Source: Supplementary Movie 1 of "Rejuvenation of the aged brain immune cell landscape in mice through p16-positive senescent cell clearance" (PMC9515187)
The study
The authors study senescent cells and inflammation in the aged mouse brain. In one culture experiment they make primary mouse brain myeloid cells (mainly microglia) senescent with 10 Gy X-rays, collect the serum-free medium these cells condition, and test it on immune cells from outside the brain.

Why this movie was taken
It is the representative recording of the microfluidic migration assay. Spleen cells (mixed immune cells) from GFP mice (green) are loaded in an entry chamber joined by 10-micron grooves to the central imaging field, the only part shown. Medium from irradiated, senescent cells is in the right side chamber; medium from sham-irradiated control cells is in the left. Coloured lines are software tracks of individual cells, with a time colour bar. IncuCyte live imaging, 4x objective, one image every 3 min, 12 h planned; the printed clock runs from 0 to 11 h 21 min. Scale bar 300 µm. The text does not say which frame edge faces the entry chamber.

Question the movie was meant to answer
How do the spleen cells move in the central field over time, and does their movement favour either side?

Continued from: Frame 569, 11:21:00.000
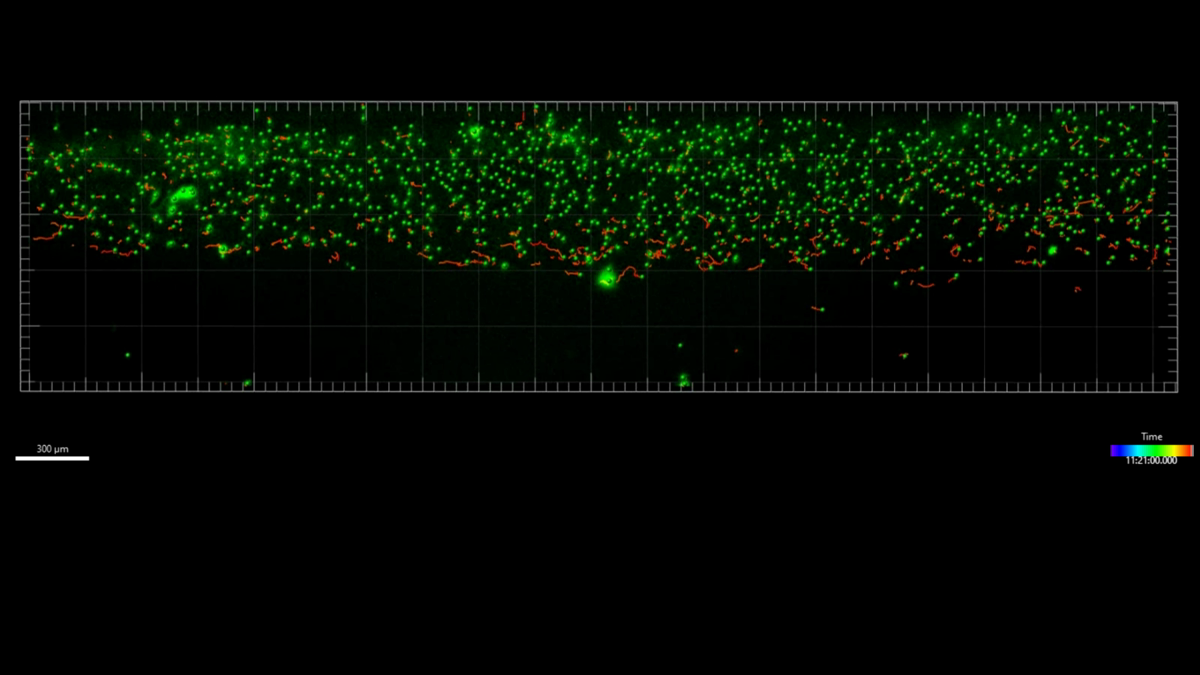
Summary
Spleen leukocytes crawl by extending actin-rich fronts and contracting their rears; an attractant gradient can bias where those fronts form. At 0:00 about a thousand GFP cells fill a band along one long edge, probably the entry side, with no obvious left-right bias. Margin cells begin crawling within the first hour. From 0:30 to 2:00 nearly two thirds of the margin cells that can be followed move more than 20 µm per half hour, almost all toward the senescent medium and in every third of the field, so the response is not confined to the source side. Individual cells move in bouts, typically 2–6 µm/min while active, with pauses and occasional reversals. Activity then fades to about one cell in eight by 4:00 and less than one in ten by 9:30, before recovering to about a third after 10:30. Interior cells show no net movement at any time; bursts of interior tracks reflect a field jump at 1:54–2:03, then an image that stretches and shrinks near the band's ends, plus linking errors. A large left-hand clump loosens from about 7:33 and breaks apart by 8:27. The opposite half stays sparse.

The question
Largely answered for direction, not for cause. Margin cells that move go toward the senescent medium with striking consistency (182 of 184 between 0:30 and 2:00), while interior cells show no bias; 1:42 and 11:21 show this best. The response is strongest early, weak in mid-movie, and revives late. Independent pauses, back-steps, outward turns and late starts favour chemotactic crawling. A weak current is not excluded: the bias is already present near the control end before a chemokine should have diffused that far, it is strongest toward the open edge, and loose outer cells shift together at 0:27 and 0:48. Stationary cells may simply be stuck. Pressure imbalance across gradient chambers is a known problem (PMC7231302). No clear accumulation appears on the senescent side, although the control end of the margin thins late. Only cells that could be followed were counted, the gradient is not visible, and one recording without swapped or matched media cannot identify the factor.

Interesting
Margin cells run along the band's edge but rarely cross into the empty half, and the interior hardly moves. Crowding may restrain interior cells, while a gradient, a current or cell contacts guide margin cells. The pattern is clear; the cause is uncertain. Vary loading density, add inert beads to report flow, and compare matched media.

The migration comes in a wave: high in the first two hours, low from about 4:00 to 10:00, then renewed. A flattening gradient, receptor desensitisation or a fading and returning current could explain it. The time course is fairly certain; the cause is a guess. A fluorescent dextran would show whether a gradient lasts, and adding fresh conditioned medium at 5 h would test the rest.

Similar neighbours respond unequally: one right-end outlier idles until about 7:09, then moves about 50 µm in 12 min, while others stay put. Cell type, receptor level or fluctuating polarity could explain this. I am fairly confident in the heterogeneity, not the cause. Label T cells, B cells and myeloid cells, block candidate chemokine receptors, and image an actin reporter.

The left clump's lower lobe swings toward the control medium, returns, then fragments (7:33–8:27). Migrating cells may pull apart weak contacts, but death or passive detachment is possible. The break-up is fairly certain; active pulling is a guess. Higher-magnification imaging with a viability dye, integrin blockade and myosin inhibition would separate these.

